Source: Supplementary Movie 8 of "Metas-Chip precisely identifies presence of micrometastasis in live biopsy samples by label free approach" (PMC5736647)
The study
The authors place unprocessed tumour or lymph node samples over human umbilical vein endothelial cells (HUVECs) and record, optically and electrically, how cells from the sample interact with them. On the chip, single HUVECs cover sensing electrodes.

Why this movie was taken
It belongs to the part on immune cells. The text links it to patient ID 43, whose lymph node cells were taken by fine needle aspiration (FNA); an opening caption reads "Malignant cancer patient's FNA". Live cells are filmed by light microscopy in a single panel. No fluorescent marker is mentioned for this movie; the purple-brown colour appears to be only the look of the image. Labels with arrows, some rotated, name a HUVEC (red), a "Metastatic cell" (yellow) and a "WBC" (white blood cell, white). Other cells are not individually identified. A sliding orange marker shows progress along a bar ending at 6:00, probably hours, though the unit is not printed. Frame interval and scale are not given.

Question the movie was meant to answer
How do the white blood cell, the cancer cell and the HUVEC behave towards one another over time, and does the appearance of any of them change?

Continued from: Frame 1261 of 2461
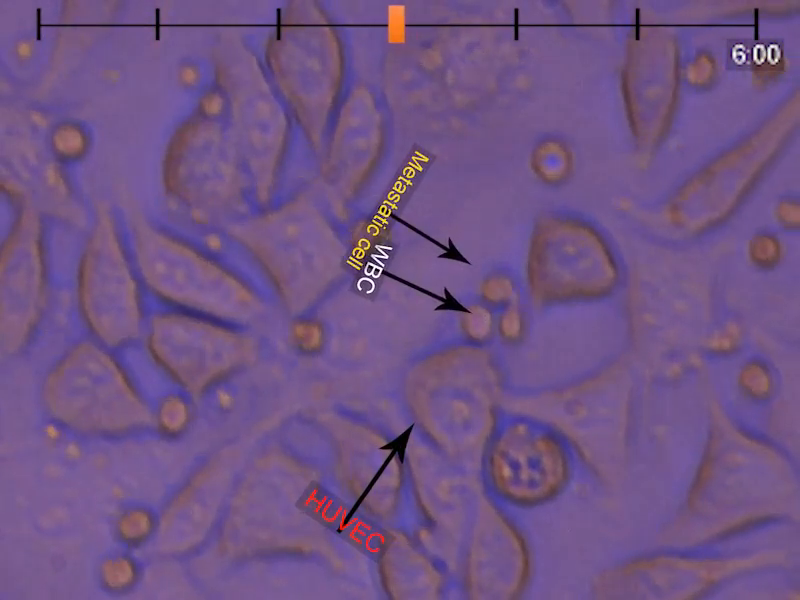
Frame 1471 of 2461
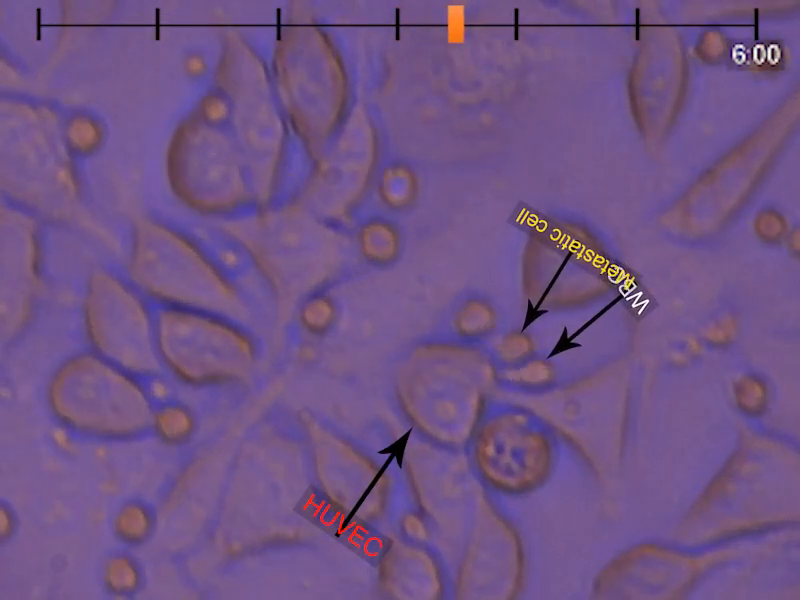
The white blood cell keeps crawling with the metastatic cell in tow and brings it up against the HUVEC's upper corner. The arrows now follow the curved-tail cell as the white blood cell, supporting my earlier identification. It advances along the HUVEC's side while a thin, beaded neck stretches back to the tumour cell, then shortens as the tumour cell follows, as expected if rear adhesion transmits actomyosin pulling force. The ring-like cell meanwhile drifts away across open ground, so a shared current cannot easily explain the pair's path.

At the corner the white blood cell stops advancing, turns outward, becomes lobed and then elongates again, its narrow end still near the tumour cell and the HUVEC. It seems to be probing, perhaps held back by its load.

The tumour cell stays compact, with no visible lysis. The HUVEC loses its narrow lower extension and becomes more rounded, perhaps through partial retraction, but its nucleus remains clear. Contact timing alone cannot show the white blood cell caused this.

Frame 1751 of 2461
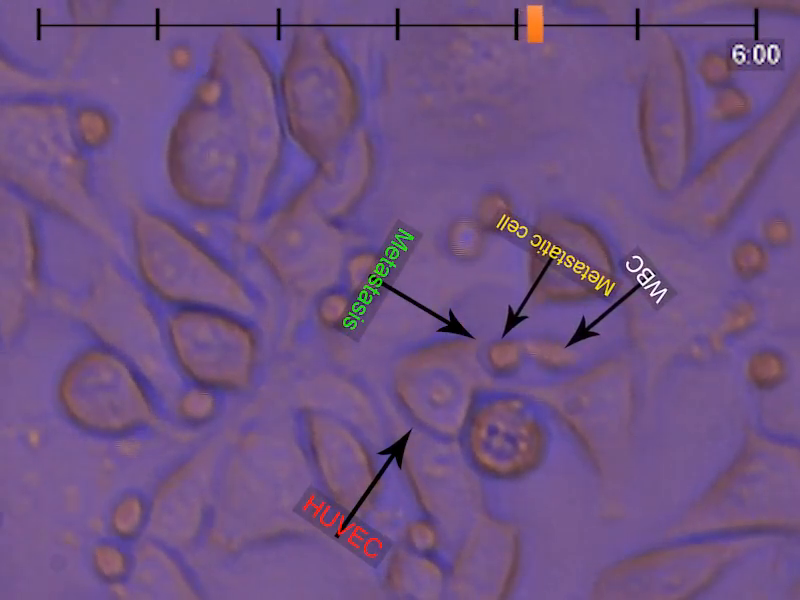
The metastatic cell stays lodged at the HUVEC's upper corner while the white blood cell can no longer tow it. The white blood cell stretches outward until only a thin neck reaches back, then the neck pulls free and a gap opens between the two for probably about four minutes. It returns, rounds up against the tumour cell, then extends again as a long, flat shape, all probably within 40 minutes. The release shows that their adhesion is reversible, and the return fits actomyosin-driven probing. Meanwhile, the other small cell that had rested near this corner leaves toward the ring-like cell, so the tumour cell is probably held there by adhesion to the HUVEC or the substrate.

The authors now mark this contact "Metastasis", but the tumour cell remains compact; neither invasion nor growth is visible, nor is killing. The HUVEC keeps a clear nucleus and regains sharper corners, which argues that its earlier rounding was reversible. The vacuole-like spaces of the large round cell beside it rearrange. This may be stress or degeneration, but nothing ties it to the white blood cell.

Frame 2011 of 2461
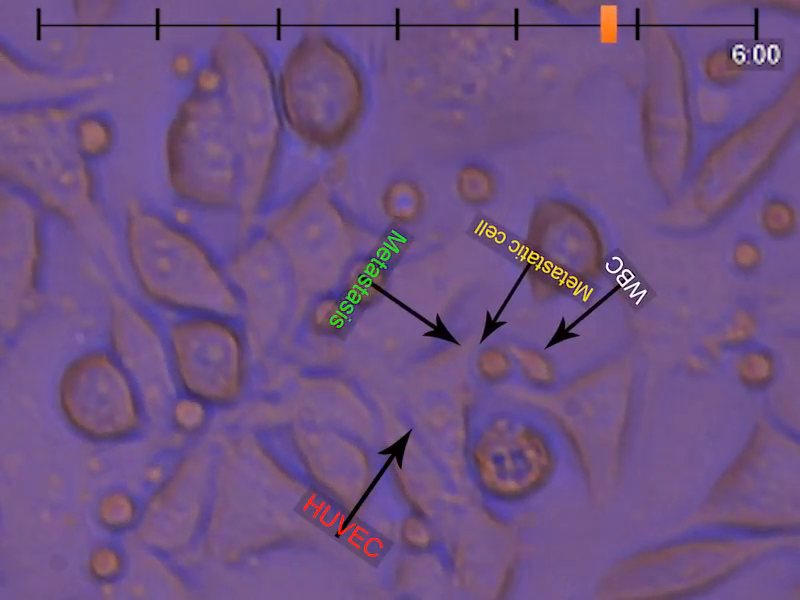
The white blood cell stays engaged with the metastatic cell but still cannot move it from the HUVEC's upper corner. Over probably 35 to 40 minutes it alternates between compact and stretched, twice drawing out a thin neck toward the tumour cell, then fans its far end and swings round into a teardrop beside it. This pivoting fits an actin-driven front probing for new footing while the rear stays adhesive. The tumour cell remains round and compact, so the authors' "Metastasis" is so far lodging beside the HUVEC, without visible spreading, invasion or lysis.

The HUVEC does change: its thick outline fades and its upper corner lengthens, as expected when a cell flattens through renewed adhesion, while its nucleus remains discernible. Nothing shows that the tumour cell triggered this. The vacuolated cell separates slightly and becomes more ragged, consistent with stress.

Farther away, a spread cell draws its tail into a thin thread, then loses it and becomes oval. This resembles the earlier round-up before division, but detachment is also possible.

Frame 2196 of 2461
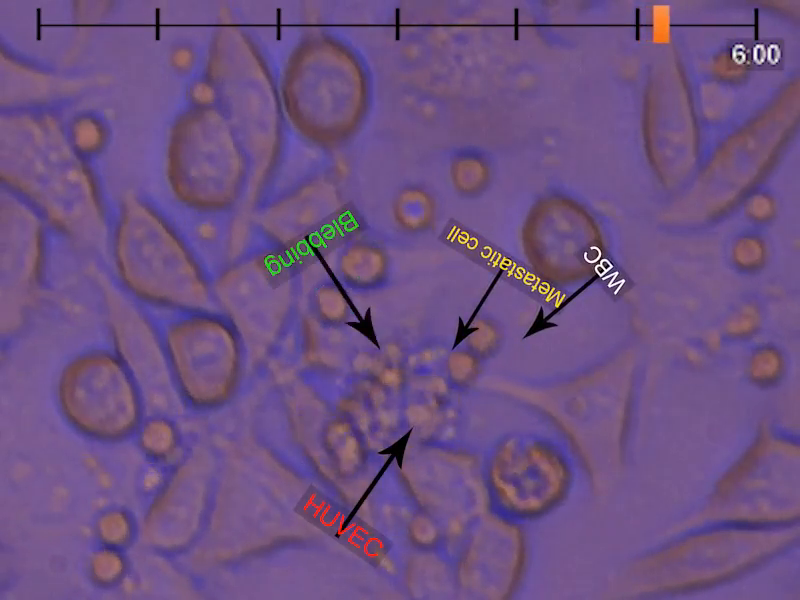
The HUVEC begins to die, most likely by apoptosis. It remains flat, with a discernible nucleus, until late in the interval. Blebs then erupt over its nuclear region and spread within probably two to three minutes through its body and the thin sheet beyond; about six minutes after onset it has contracted into a heap of blebs beneath the authors' "Blebbing" label. In apoptotic cells, caspase cleavage of ROCK releases its autoinhibition, and myosin II hyperactivation drives such blebbing [PMC8508646]; no caspase or membrane-integrity marker confirms that here. Its outline had merged with the flat sheet beside it, so a share from a neighbour cannot be excluded. My earlier reading of its flattening as renewed adhesion was no sign of lasting health.

Beforehand, the white blood cell pivots around the metastatic cell and becomes thick and refractile on top of it, the last time about three minutes before the first blebs. It stretches once more and rounds up just after onset. The tumour cell stays compact at the collapsing corner and is not visibly killed. Lymphocyte granzymes or death-receptor signals, tumour-cell factors or unrelated stress could be responsible; proximity cannot separate them. Most surrounding spread cells stay intact and the vacuolated cell persists, so the death looks local, not culture-wide.

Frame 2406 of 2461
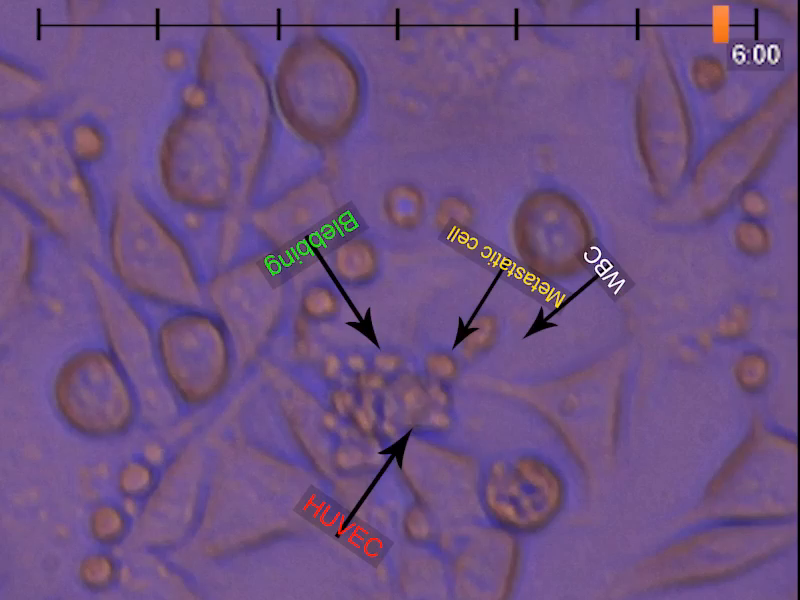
The HUVEC's blebs stop churning and coarsen into a cluster of larger blisters around one smooth, swollen body, as expected late in apoptosis. Within probably about two minutes, fine blebs give way to this body, which may contain the nucleus. Over the next three to five, it becomes paler and less refractile, while the lower blebbed lobe swells into a faint blister. Water entry through a failing membrane, or secondary necrosis, could explain the fading, but no permeability dye confirms it. The HUVEC shows no sign of respreading.

The white blood cell lengthens beside the metastatic cell, then shortens to an oval still close to it, so it remains motile after blebbing begins. The tumour cell stays compact, without blebs.

Only about the first seven minutes of this interval show living cells. After that one image is held while the marker advances by roughly another 20 minutes, so the stillness says nothing about whether the HUVEC's collapse has finished or the white blood cell has stopped. Which cell, if any, triggered the death remains unresolved.

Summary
Endothelial cells anchor through adhesions and actomyosin tension, while loosely attached sample cells settle among them and some crawl over the culture. Times assume the bar is in hours. During the first hour, rounded cells ruffle reversibly and one attached cell divides, so the culture is alive. By about 2:05, the labelled white blood cell crawls to the labelled metastatic cell. Until about 3:30, it keeps a narrow attachment to that cell and apparently tows it to the HUVEC's upper corner. The tumour cell then lodges there; the white blood cell lets go for a few minutes near 3:50, returns, and pivots and stretches without moving it. The HUVEC stays flat with a discernible nucleus until shortly after 5:00, then blebs, starting over its nuclear region, and contracts within about six minutes, most likely by apoptosis. Its fine blebs coarsen into blisters, and its body fades. The white blood and tumour cells remain beside it, without blebs. From about 5:20 one image is held while the marker runs on, so the final outcome is unknown.

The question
Partly. The movie clearly shows the white blood cell reaching the metastatic cell, staying attached and probably pulling it to the HUVEC (frames 971 to 1471). The tumour cell then lodges beside the HUVEC (1751 to 2011). The HUVEC changes most, passing from spread to blebbing and collapse (2151 to 2246). The white blood cell repeatedly elongates and rounds; the tumour cell deforms briefly but shows no lysis, spreading or invasion, so the "Metastasis" label goes beyond visible behaviour. The movie cannot show which cell, if any, triggered the HUVEC's death: there is one such event, and identities rest on the authors' labels. The paper's companion movies help a little. HUVECs with non-malignant node cells (Movie 5) or healthy donor white cells (Movie 6) stay spread for about seven hours on the same kind of bar, whereas with another malignant aspirate (Movie 7) a HUVEC beside a round malignant cell collapses into a similar bleb heap with no white blood cell labelled. This favours something in the malignant sample over white blood cells in general, but these are single examples.

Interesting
First, the white blood cell seems to carry the tumour cell by its rear, which could bring tumour cells to endothelium. Over about 15 minutes (1161 to 1261) the tumour cell travels some three of its diameters toward the HUVEC while the nearby ring-like cell does not follow. I am fairly confident of prolonged attachment and moderately confident of towing, because drift may contribute. The "metastatic" cell is no wider than that ring-like, possibly red, cell, so two leukocytes holding each other is a real alternative. Epithelial and CD45 dyes with membrane imaging, and integrin or ICAM-1 blockade, would test it.

Second, the HUVEC dies while the two small cells beside it persist. This could be misdirected cytotoxicity, a tumour-cell factor or unrelated stress. Elsewhere, liver cancer cells caused necroptosis of HUVECs without contact, through heparanase [PMC7889896], so regulated necrosis is another route. Blebbing is certain, apoptosis likely and cause unknown. Caspase, MLKL and permeability reporters would define the death; culturing HUVECs with each cell type alone, and with granzyme or Fas blockade, would probe its cause.

Third, a vacuolated round cell that settled beside the HUVEC in the first quarter of an hour persists there for hours, and several distant attached cells are rounder at the end than at frame 1261. This may reflect stress or mitotic entry, and weakens my claim that disturbance was purely local. Confidence is low; DNA, lysosome and viability dyes, with sample-free controls, would help.

